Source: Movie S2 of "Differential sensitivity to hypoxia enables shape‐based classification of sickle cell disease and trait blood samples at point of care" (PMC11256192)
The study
The authors develop a microscopy blood test for sickle cell disease and sickle cell trait. They mix blood with a low (0.1%) or a high (0.3%) concentration of sodium metabisulphite, a chemical that removes oxygen, and image the red blood cells. Sickle hemoglobin can polymerise when oxygen is low.

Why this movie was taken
It is one of four real-time recordings (disease or trait blood, each at 0.1% or 0.3%) made to study the kinetics of the cells' response. This one is a disease (homozygous) sample, ID D188, at 0.3%. Blood is diluted 20 times in RPMI-1640 medium with the chemical and sealed in a thin glass chamber (30 µm high in the standard assay) at room temperature. The cells are unstained and seen in brightfield with a smartphone microscope (40X, 0.65 NA objective); there are no fluorescent markers. Single panel: a bright field of view surrounded by black, with a printed treatment label and a clock in minutes. The recording covers 30 min, captured at 30 fps and sped up 29.8 times. No scale bar is seen in the frames provided.

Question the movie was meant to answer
Does the appearance of the red blood cells change during the 30 min, and if so when, in how many cells, and into what shapes?

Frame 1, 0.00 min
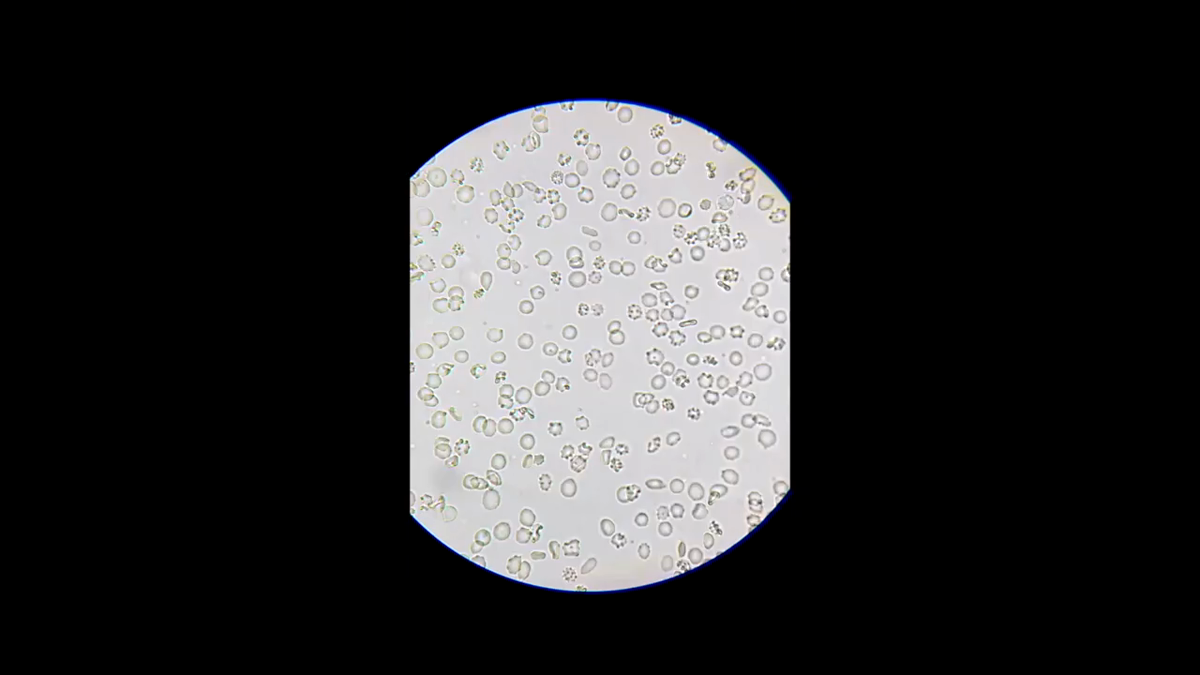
These are red blood cells from a person homozygous for sickle hemoglobin: membrane bags without nuclei, packed with hemoglobin and supported by a flexible spectrin skeleton that normally lets a disc deform and recover in capillaries. Sickle hemoglobin carries a valine in place of a glutamate on each beta chain. When it loses oxygen, that valine fits a pocket on a neighbouring molecule, and the hemoglobin can assemble into stiff fibres that distort the cell. Metabisulphite is about to consume the oxygen in the sealed chamber, testing how soon, and in how many cells, this happens.

At the start the population is already mixed. Many cells are smooth, round discs, so most probably hold little polymer yet. Many others are crenated, with regular knobs around the rim and over the surface. This echinocyte form reflects membrane and skeletal imbalance, perhaps from glass contact, storage or the medium, and is not itself evidence of sickling. A few cells are narrow rods or pointed ovals; they may be irreversibly sickled cells, which keep their shape even when oxygenated, although some could be discs seen edge-on. Those existing shapes set the baseline: only cells that change from here can be counted as responding.

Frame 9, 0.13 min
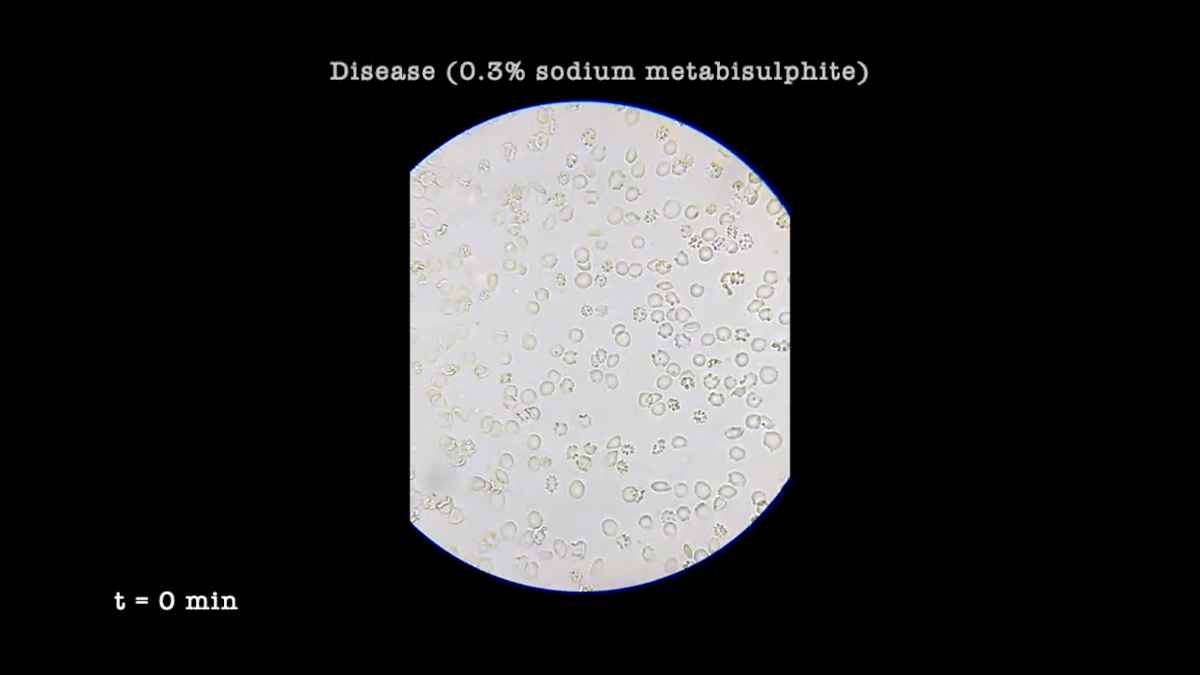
The red cells have not begun to sickle: over these few seconds the smooth discs stay round and the crenated cells keep their knobs, with no new points or elongated outlines that I can attribute to polymer. That fits the chemistry, because metabisulphite must first use up dissolved oxygen and draw oxygen off the hemoglobin. Even then, from other work, fibres form only after a delay, which depends steeply on the concentration of deoxygenated sickle hemoglobin in each cell.

What does change is how some cells lie. At least two narrow cells, a straight rod amid the cluster right of centre and a curved one beside a crenated cell above it, now show broader oval faces. They were most likely flattened cells seen edge-on that rolled as the fluid settled, which favours that alternative over irreversible sickling for some of the baseline rods. Cells toward the left look paler, but this is defocus rather than hemoglobin loss.

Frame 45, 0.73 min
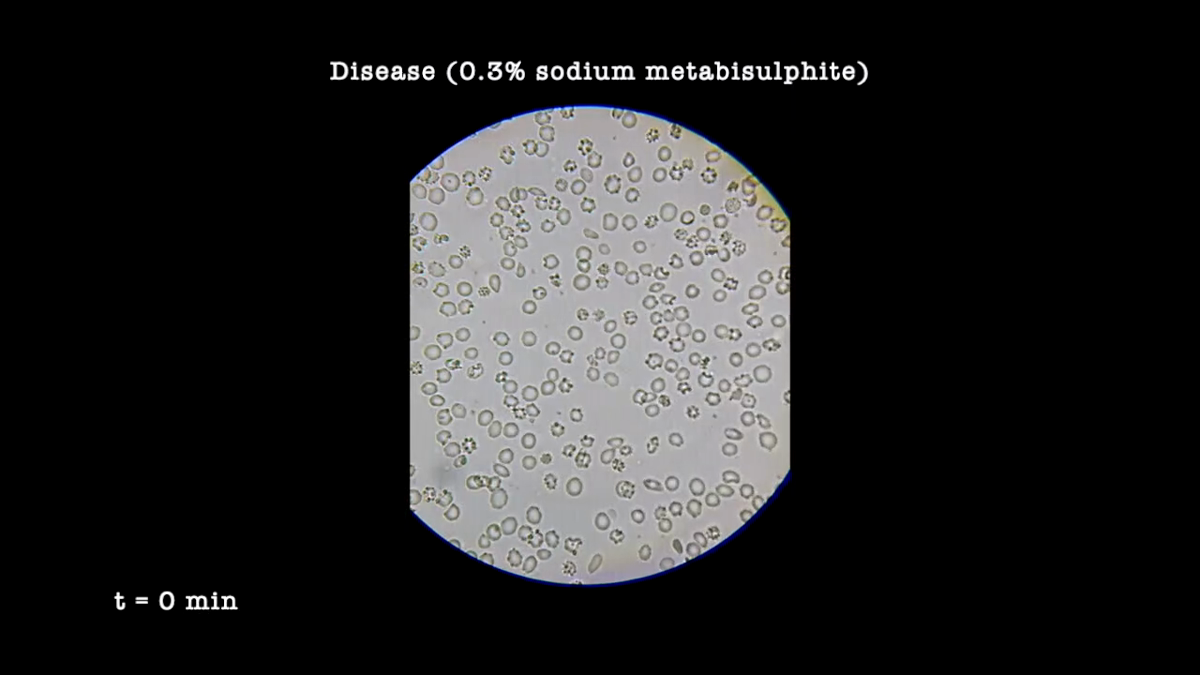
The red cells still show no sickling in this first minute: discs I can follow keep their rounded outlines, crenated cells keep their knobs, and no cell grows a spike or stretches into a crescent. Metabisulphite is probably still using up oxygen, or the hemoglobin is in the delay before fibres form; unchanged shapes cannot separate the two.

The darker, crisper outlines appear abruptly across the whole field at the end, so they come from refocusing and exposure, not polymer. The small corners now visible on many discs may be mild crenation that was hidden before. Cells on the left now look as well filled as the rest, confirming that they had not lost hemoglobin.

Several thin rods there have given way to round or oval faces, probably as discs settled flat. A pointed oval and a dark spindle near the lower edge persist, making them better candidates for irreversibly sickled cells.

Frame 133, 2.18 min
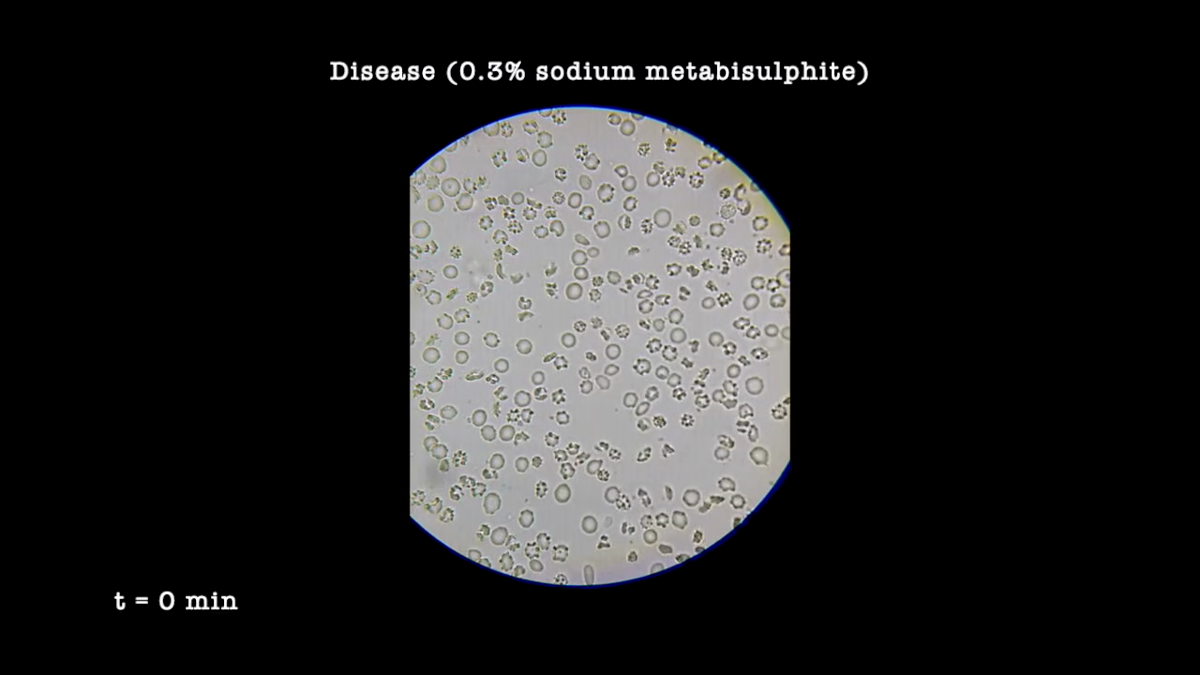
Sickling has begun. The first disc to respond, in the upper right, turns mottled at about 1.2 min and is a compact dark body seconds later; a neighbour follows at 1.4 min, a few more by 1.7 min, then many together. By 2.18 min more than a third of the smooth discs have left that shape, though the coarse printed clock still reads 0.

Each collapse takes only seconds. An isolated disc near the centre is still round at 1.78 min, shows two dark masses with a clear band between them at 1.85 min, and is a bent crescent by 1.92 min. Hemoglobin has probably lost enough oxygen to pass its delay, so that polymer grows quickly and gathers the cell's contents into a few stiff masses. Most responders become compact, angular or notched rather than long sickles; other work finds that sickled shape depends strongly on how fast oxygen is removed (PMC11008125).

Rolling edge-on could narrow some outlines, but not explain the dark masses and notches. Neighbours share the medium yet respond at different times. Large pale discs remain round, perhaps because their hemoglobin is more dilute or richer in fetal hemoglobin. Crenated cells that keep regular knobs cannot yet be scored.

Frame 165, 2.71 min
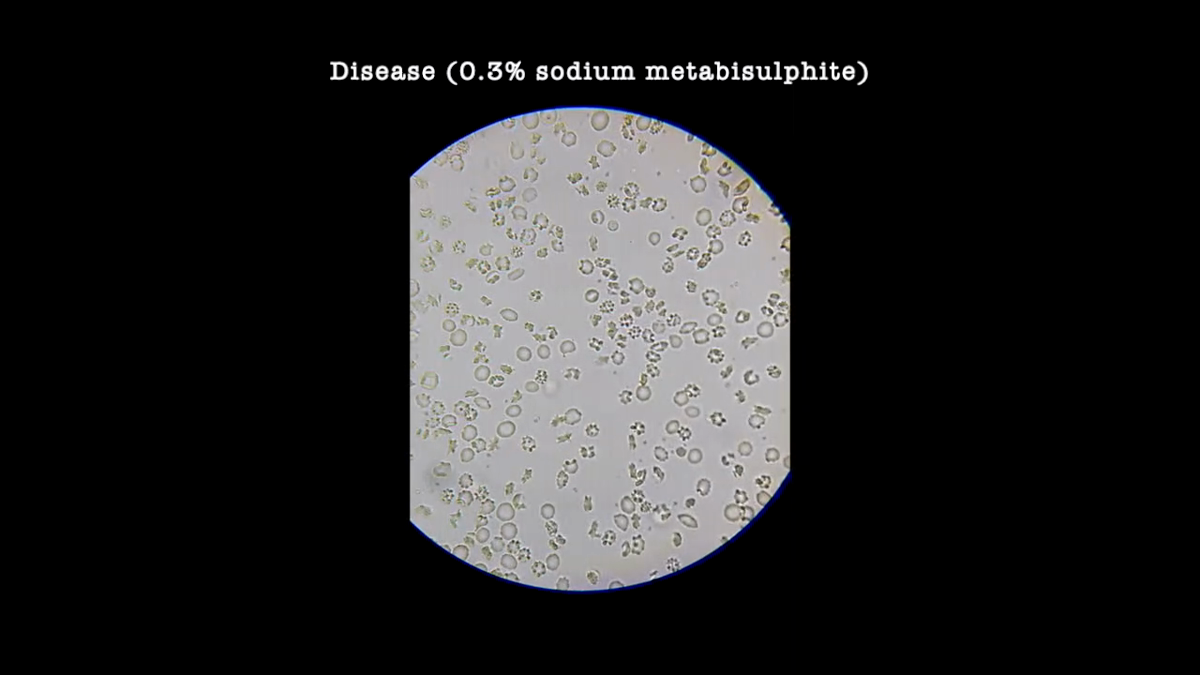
Sickling continues at much the same pace. The microscope has moved to a different group of cells by 2.26 min, so the many angular cells there cannot be counted as new responders; but within this group roughly a quarter to a third of the remaining smooth discs collapse by 2.71 min, scattered among neighbours that stay round.

The collapses show what happens inside. In a large disc near the upper right edge, dark material gathers along one side by about 2.3 min while the rest of the cell clears to a pale outline; that outline fades and by about 2.6 min only a narrow, angular body remains. Near the lower edge, a smooth oval cell develops dark masses by 2.31 min and is a small dark body by 2.71 min. A third, already notched, narrows to an open, angular crescent.

This sequence suggests that growing polymer draws most of the hemoglobin into one or two dense masses within seconds, and the emptied membrane then folds in around them. Such fast loss of outline is easier to explain by folding than by water loss.

Most large discs stay round and most crenated cells keep their knobs, consistent with widely varying delays. No changed cell visibly recovers its disc.

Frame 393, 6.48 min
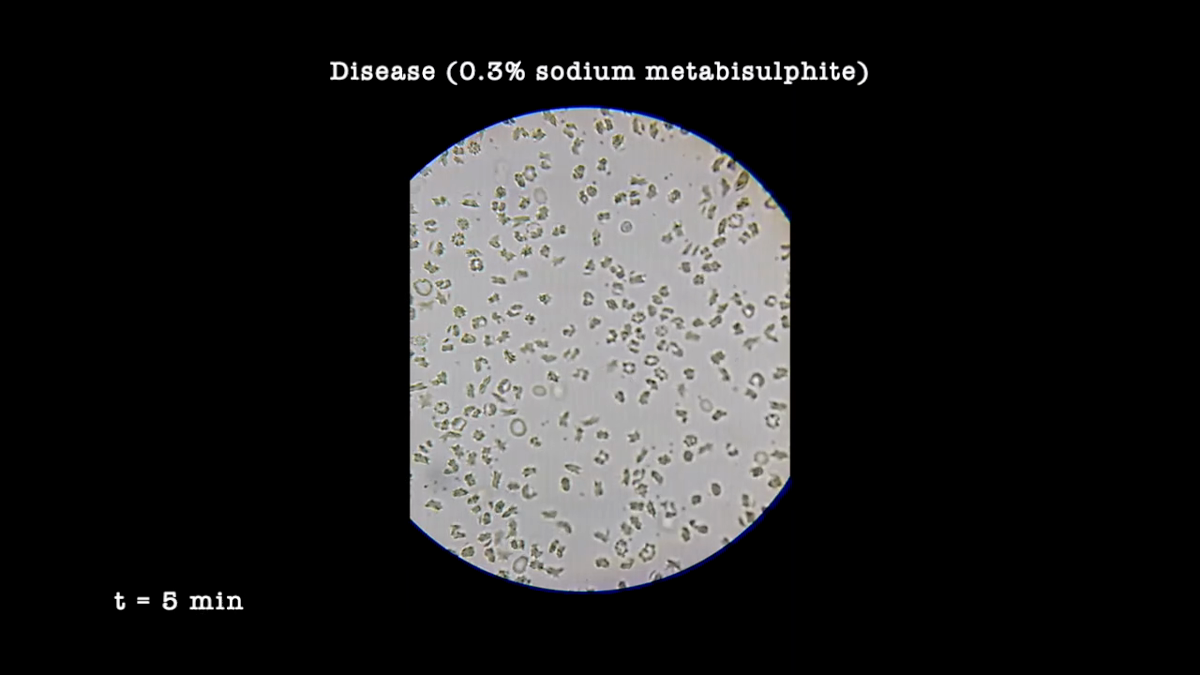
The response has spread to nearly all red cells. Most of the remaining discs collapse by about 4.6 min, and only stragglers follow, so the curve is flattening. In a pair of adjacent discs left of the central cluster, one is angular by 3.96 min and its partner by 4.59 min, which again points to each cell having its own delay.

Crenated cells can now be scored: many trade regular knobs for compact, dark, few-lobed bodies, probably as polymer overrides the skeleton's crenated shape. A pointed oval near the lower edge gathers into two dark lobes joined by a narrow bridge by 2.97 min, so it was still deformable, and a pointed outline alone does not prove irreversible sickling.

Most large pale discs were merely late, not resistant; one near the lower right edge lasts to 5.85 min but is no longer a ring at 6.48. The few remaining pale rings may be rich in fetal hemoglobin, low in hemoglobin concentration, or transfused donor cells. Long crescents stay rare, as expected if rapid deoxygenation seeds many short polymer domains.

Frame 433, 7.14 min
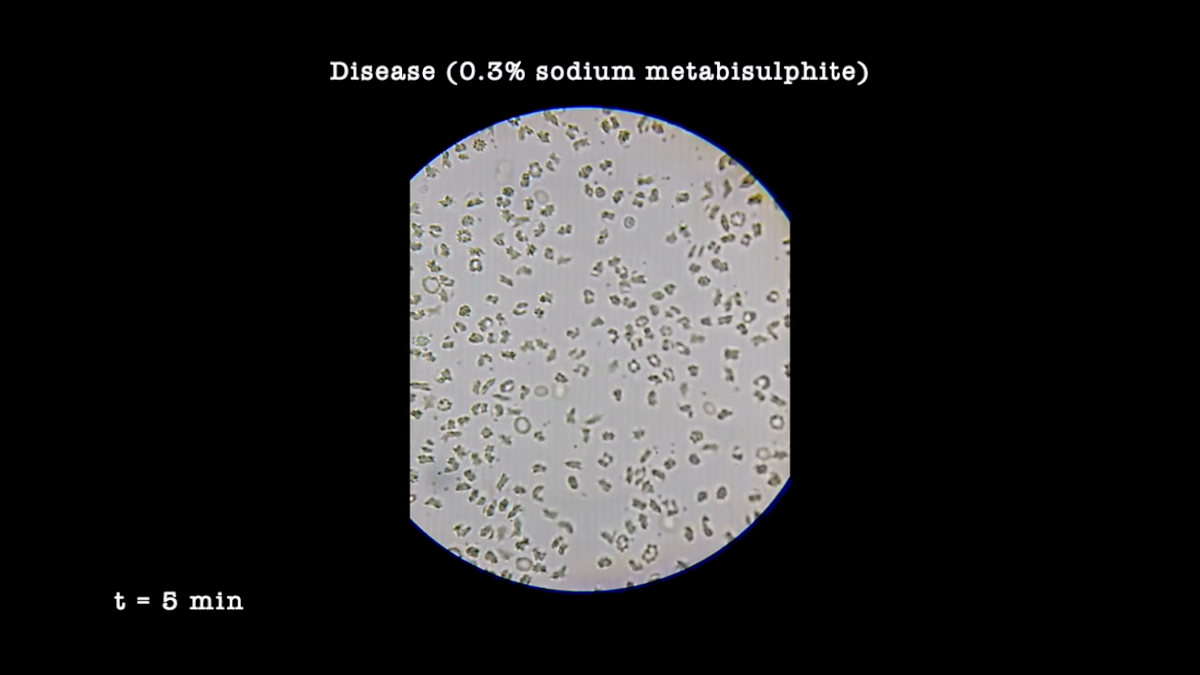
The response has reached a plateau: I can identify no new collapse during this interval and no cell returning to a disc. The angular, notched and few-lobed cells keep their individual outlines as the whole field drifts slightly, as expected if polymer now holds each membrane in a fixed shape and the sealed medium stays low in oxygen. Polymer could still be growing inside them, since outline reports only the deformation it causes.

About seven pale round or oval red cells also persist, including large rings at the left and in the lower half. Their stability through this interval suggests that they are more than briefly delayed, though the cause remains unknown. A small round cell above the central cluster is different: it has a granular interior and lacks the tint that hemoglobin gives its neighbours, so it is probably a white cell or a hemoglobin-free ghost and should not be counted as resisting sickling.

Some knobbed cells and smooth, dark ovals also hold their form. They may contain polymer without marked distortion, so "nearly all" in my last note fits loss of the disc better than proven sickling.

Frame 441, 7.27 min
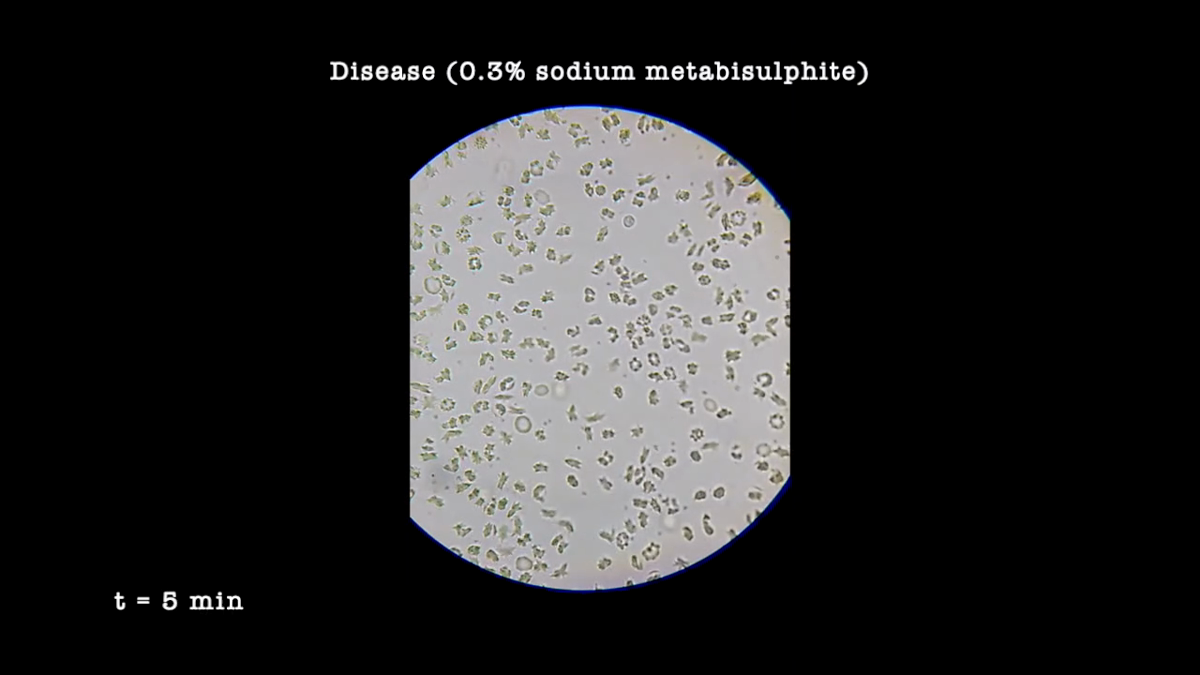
The red cells remain at the plateau: over these few seconds I can follow no disc collapsing and no deformed cell rounding up. The spikier outlines appear across the whole field together by 7.19 min and then hold, so they come from sharper focus rather than a burst of new polymer.

The clearer view does refine the end shapes. Many bodies I called compact and few-lobed carry several sharp points, like small stars or holly leaves, and some thick-rimmed rings have scalloped edges. Multiple points fit fibres growing from several domains and pushing the membrane outward in different directions, though crenation could still account for cells with evenly spaced knobs, such as one near the upper left margin.

Most pale rings and ovals stay smooth even in better focus, which supports their being undistorted. The faint ring near the lower right edge is an exception: small beads now show around its rim, either mild crenation or an early effect of polymer. Faintness may mean little hemoglobin, or simply hemoglobin spread over a wider disc, so partly lysed cells join the possible explanations without being shown.

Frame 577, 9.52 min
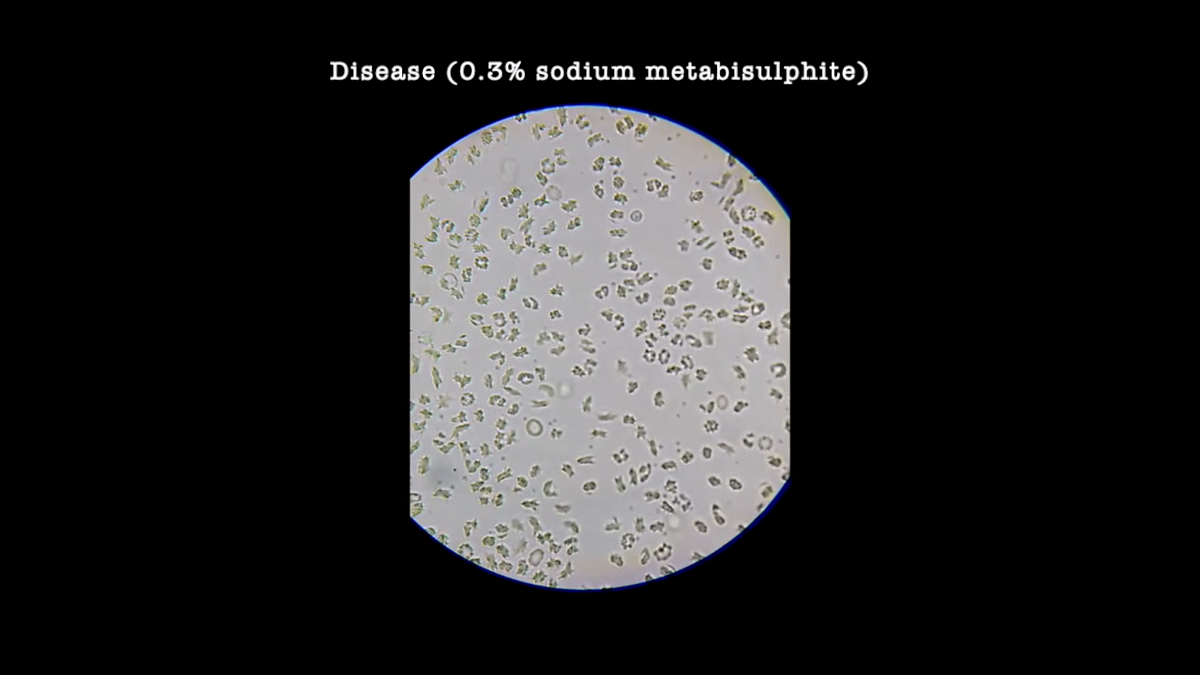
The population stays near its plateau, but at least one of the pale holdouts now gives way. The faint, smooth oval cell just left of the field's centre is still oval at 7.65 min, becomes a curved, indented crescent by 8.01 min and keeps that form through 9.52 min. Its probable cause is delayed polymer: a cell with dilute or fetal-hemoglobin-rich contents needs much longer to nucleate fibres, then deforms quickly once they grow. It remains fainter than its neighbours, so a thin, partly emptied cell folding or tilting could look similar. This one cell weakens my earlier suggestion that the pale cells are more than briefly delayed.

Other pale red cells, including the large ring below centre, keep their outlines. Spiky and notched cells shift relative to one another as the fluid drifts, yet I see none recover a disc, consistent with polymer persisting in low oxygen.

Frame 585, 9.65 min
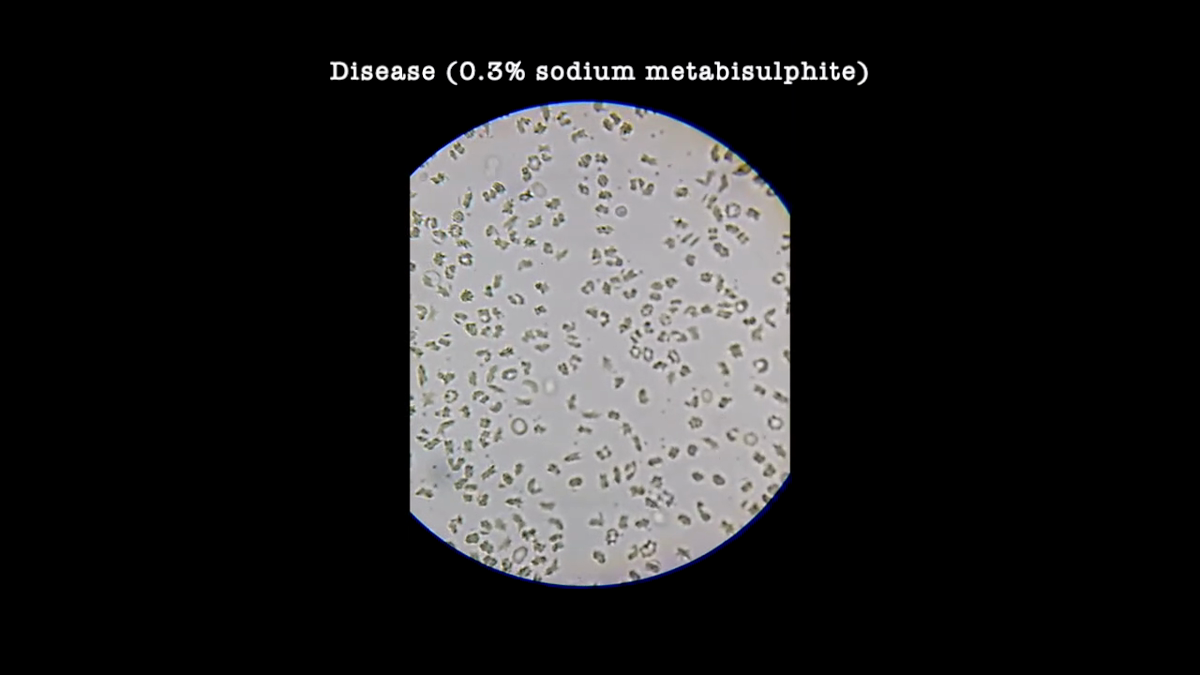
The red cells stay at the plateau: over these few seconds I can follow no disc collapsing and no deformed cell regaining its disc. Notched, lobed and crescent cells keep their individual forms and their spacing as the whole field shifts together. The stage or chamber probably moved, so the angular cells and thick-rimmed rings newly entering at the right edge cannot be counted as fresh responders.

Many star-like cells lose their fine points together by 9.56 min. That is softer focus rather than melting polymer, which would be unlikely in medium that should still be low in oxygen. The notches and folds survive the blur, so they are a safer sign of distortion than the number of spikes.

The pale cell left of centre that bent by 8.01 min is still a crescent, which slightly favours a lasting deformation over a brief tilt. The pale ring below it remains smooth and undistorted.

